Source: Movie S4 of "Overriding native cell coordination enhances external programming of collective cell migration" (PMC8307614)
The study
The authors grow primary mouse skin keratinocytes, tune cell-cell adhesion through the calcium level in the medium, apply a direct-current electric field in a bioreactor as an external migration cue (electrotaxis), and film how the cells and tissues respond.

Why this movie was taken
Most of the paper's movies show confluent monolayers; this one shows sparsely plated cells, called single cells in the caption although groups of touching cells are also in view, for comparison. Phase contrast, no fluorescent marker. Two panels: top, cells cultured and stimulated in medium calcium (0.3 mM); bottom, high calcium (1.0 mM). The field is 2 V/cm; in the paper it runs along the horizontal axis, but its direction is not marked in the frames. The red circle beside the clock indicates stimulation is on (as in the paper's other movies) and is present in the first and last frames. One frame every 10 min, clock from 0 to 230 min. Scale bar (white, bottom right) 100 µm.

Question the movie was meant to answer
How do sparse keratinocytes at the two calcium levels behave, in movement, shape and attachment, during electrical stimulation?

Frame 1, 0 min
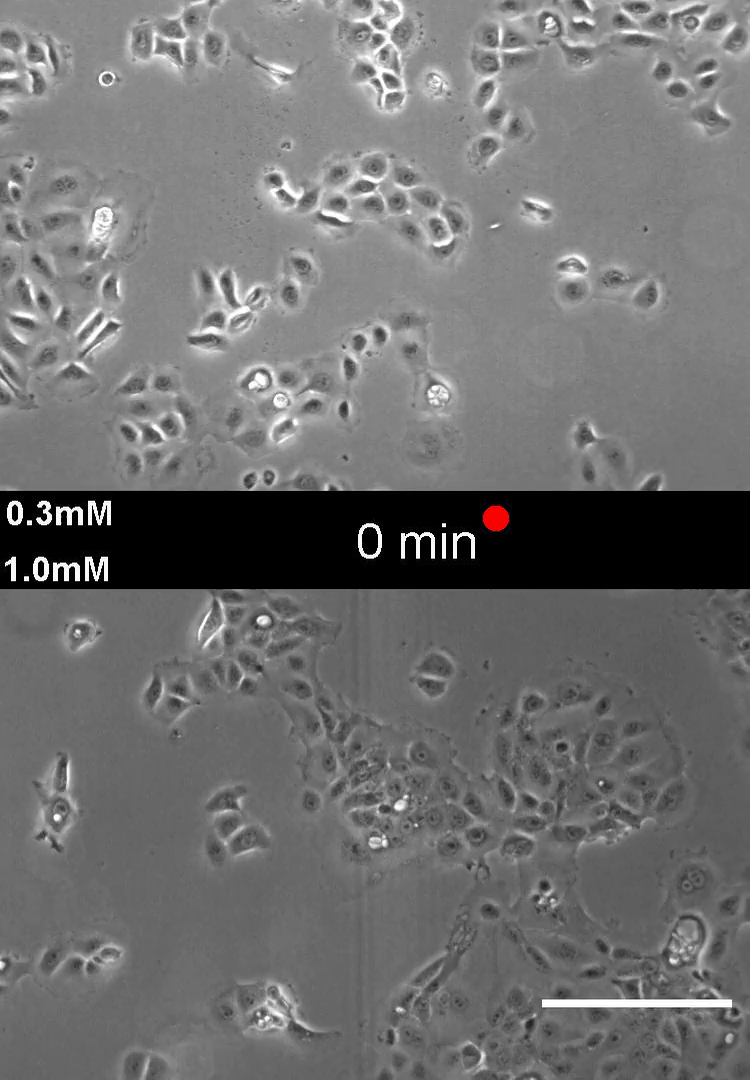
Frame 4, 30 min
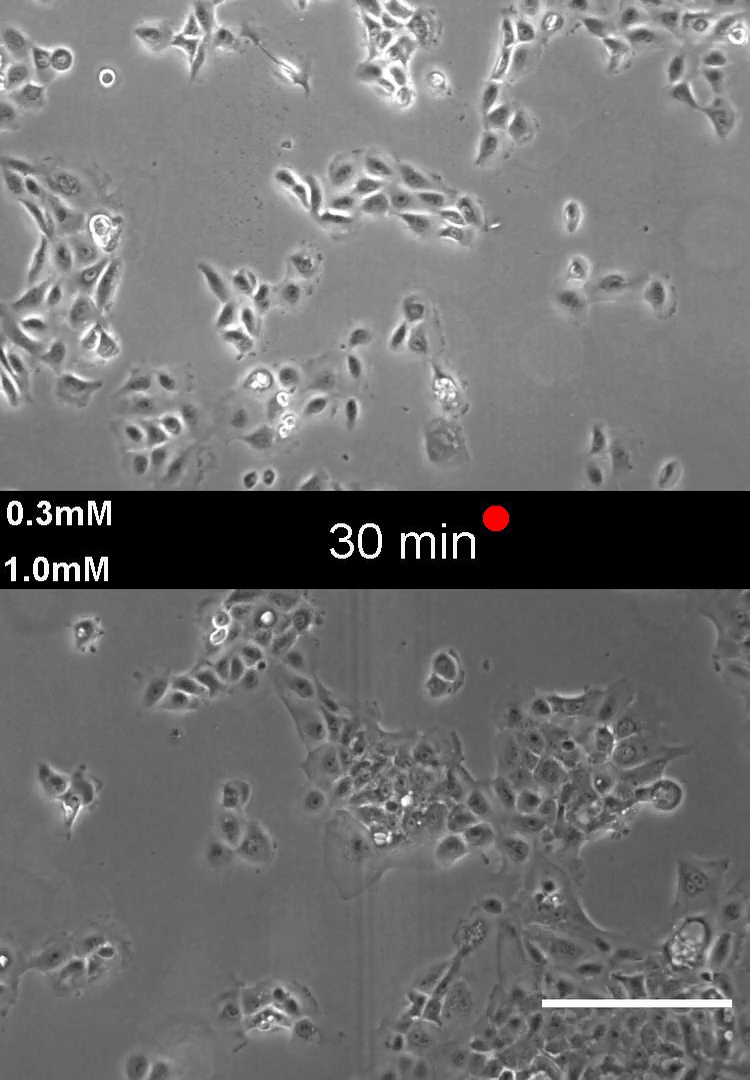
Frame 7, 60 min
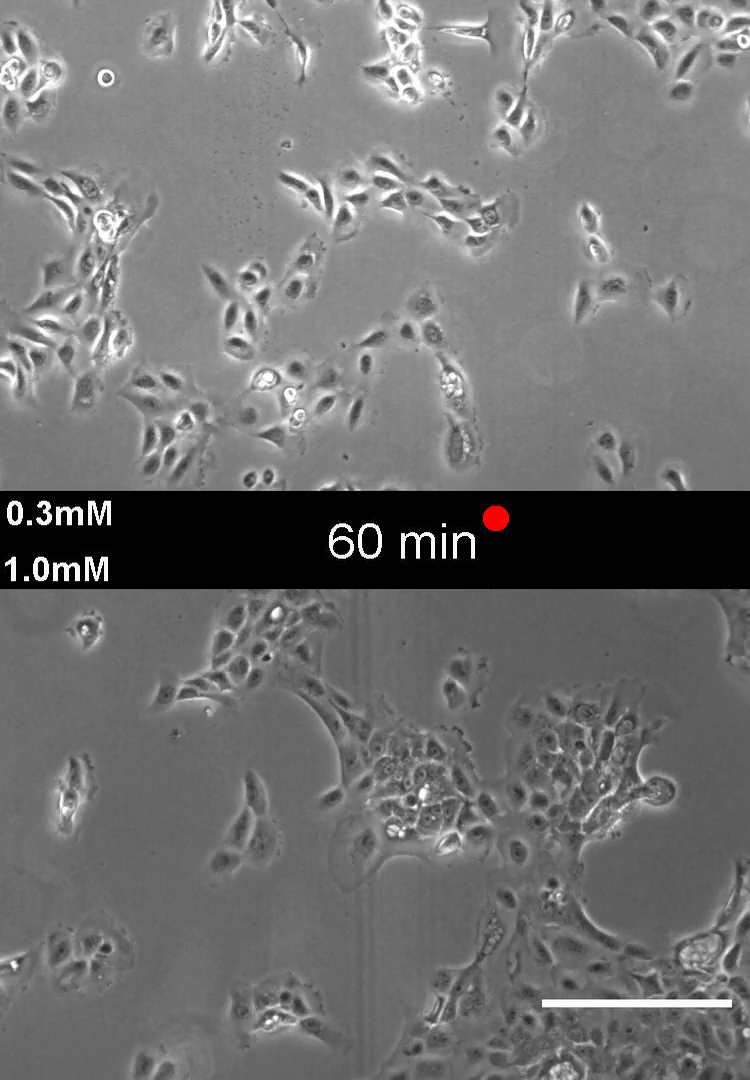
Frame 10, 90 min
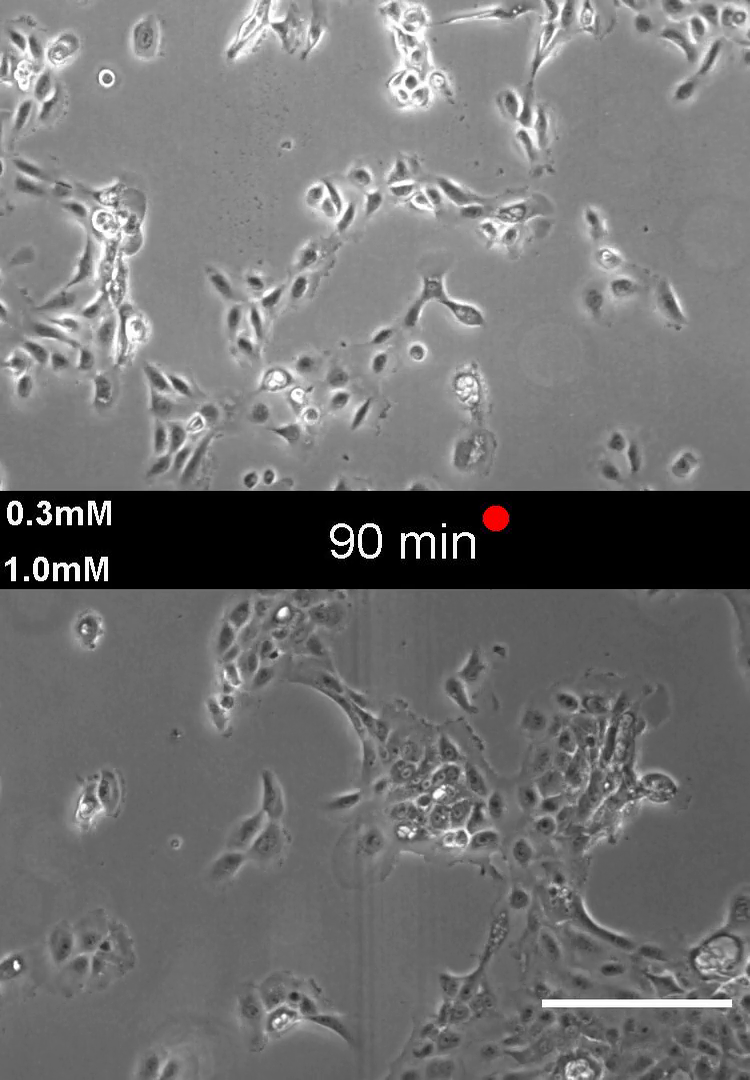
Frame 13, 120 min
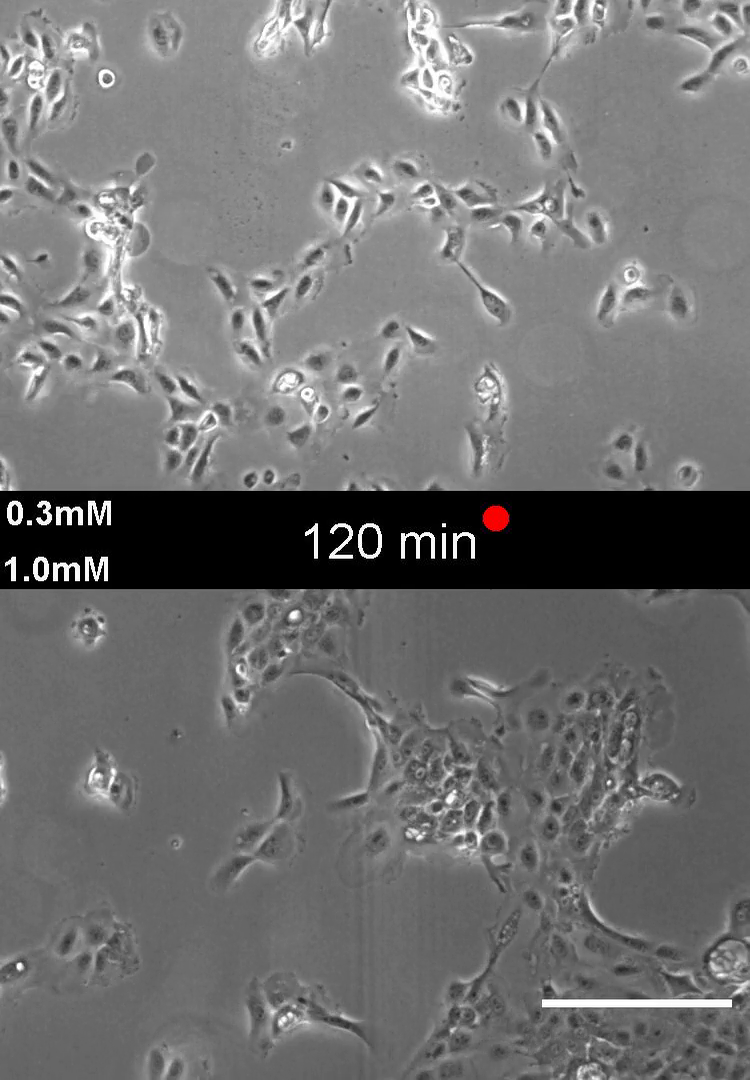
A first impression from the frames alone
Large groups lose their favoured-side lamella first, at both calcium levels. Seen: the broad, thin favoured-side lamella of the 0.3 mM sheet shrinks over the first 30-40 min. One 1.0 mM island loses its broad outer rim over a similar time. Small groups are meanwhile starting to move that way or spread fronts. The edge expected to be strengthened by the cue collapses first when many cells sit behind it. Inference: early myosin contraction shared through junctions, field damage to the most exposed cells, or a cue that small groups read differently. The notes record each withdrawal separately. The shared timing across calcium levels and the dependence on group size remain unexplained.

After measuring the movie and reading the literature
Leading edges of two larger cell groups retract
In an electric field the two largest scoreable patches of skin cells (2 of 2) pulled in their front edge within 10 to 50 minutes while eight smaller groups (8 of 8) did not; the paper already reports this collapse for its full-size sheets, with its calcium dependence, timing, cell damage and drug tests.

Movie S4 cannot by itself show that the field causes these edge losses: it has no field-off frames, no drug, no cadherin block and no death dye. What it shows is this. The largest patch at 0.3 mM calcium starts with a wide, thin skirt on its right, the side towards which cells later move, and that skirt shrinks within 10 to 40 minutes. One island at 1.0 mM loses its scalloped right rim over a similar time. Both edges withdraw about 10 µm and recover within one to two hours. I then scored every group with a usable right edge: 2 of 2 large groups withdraw and 0 of 8 smaller ones do. Six more groups could not be scored, and one of them has a single front cell that draws in while the group advances.

Two measurements go against the first reader's wording. The 1.0 mM island pulls in its top edge as early and as far as its right edge, so the loss there is not special to the favoured side. And most small groups begin without a broad front skirt, so they have less to lose. Dependence on group size is therefore a pattern in ten groups, not an established rule.

The other movies show what this most likely is. Full sheets hold or slowly advance their right edge before the field, then retract at 1.0 mM and slightly at 0.3 mM, while a low-calcium sheet advances (S2). None of three sheets retracts without a field (S1). Blocking E-cadherin largely removes it (S6), although at my resolution the 1.0 mM remainder is close to the small 0.3 mM dip; the paper's own plot is clearer. At one frame per minute the edge turns back about 10 min after the field starts, before the main rise of death dye (S3), though slight dye overlaps. Blebbistatin worsens retraction and Y-27632 changes little (S5), against myosin contraction as sole driver.

The paper reports the finding directly: collapse at both calcium levels within 15 minutes, lamellipodium before cell body, damage, inhibitors and cadherin rescue. It also states the contrast the reader found puzzling, that single cells do not retract, citing this movie. What remains is that two islands inside that control movie retract mildly. That this is the same process is inference, about 75% likely; its cause in islands is untested.

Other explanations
1. Shared myosin contraction as sole driver: about 15%. For: island compacts and its top edge comes in too. Against, in monolayers only: blebbistatin worsens retraction (-14 px at 120 min, -30 at end, versus -1 untreated at 120); Y-27632 -2 px, like untreated; paper concludes the same. Untested in S4.
2. Field damage to exposed cells as initiator: about 10%. Against: in S3 the edge turns back before the main dye rise; 8 of 8 smaller groups in the same fields do not retract; low-calcium and DECMA-1 sheets advance. For: a small dye rise (126 to 147-194 px) overlaps the retraction, and membrane entry may lag injury, so it is not excluded.
3. Small groups read the cue differently: about 10%. 0 of 8 retract, but adhesion-dependent retraction and their smaller starting lamellae both predict that.
4. Ordinary lamella turnover, handling or flow at the start, without the field: about 15% for S4 alone; cannot be excluded there. In monolayers S1 and the S2/S5 field-off hours argue against it.
5. Drift or segmentation artefact: under 5%; both losses are visible by eye.
Rivals 1-3 can contribute to the main explanation, so values do not sum to one.

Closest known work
PMC8307614 (source, opened) is the nearest: same cells, field, calcium levels, side, timing, lamellipodium-first order, death dye, inhibitors and cadherin block. Left as new: only that 2 islands of tens of cells, inside the movie used as the single-cell control, also lose their front edge.
PMC8962779 (opened, keyword passages): epithelial edges compete with the electrical command, recoil at non-leading edges; no leading-edge collapse in passages read.
PMC10925272 (opened, keyword passages): model of region-dependent speed in MDCK electrotaxis; no collapse in passages read.
PMC10365154 (opened, keyword passage): CD9 and leader cells in HaCaT collective electrotaxis; no retraction passage returned.
PMC12193095, PMC12044391 (not opened, abstract openings only): cell groups and cell-cell interactions in fields.

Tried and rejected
Chain right-edge 'retraction' of 22 µm: debris joining the mask; by eye it advances. Sheet top-edge series clipped at the search limit, not used. Box-limited groups not used. Left-middle group reads -7.4 µm at 50 min in a check, where the box touched a neighbour, but +5.3 in the tighter box of a check. Two flat cells checked as single-cell retractions that would contradict the paper: the binucleate 1.0 mM cell touches the cropped sheet and collapses mainly from its left; the flat 0.3 mM cell loses its rear while its right side advances. Neither is a clean lone-cell front retraction. Eight literature searches gave no closer paper.

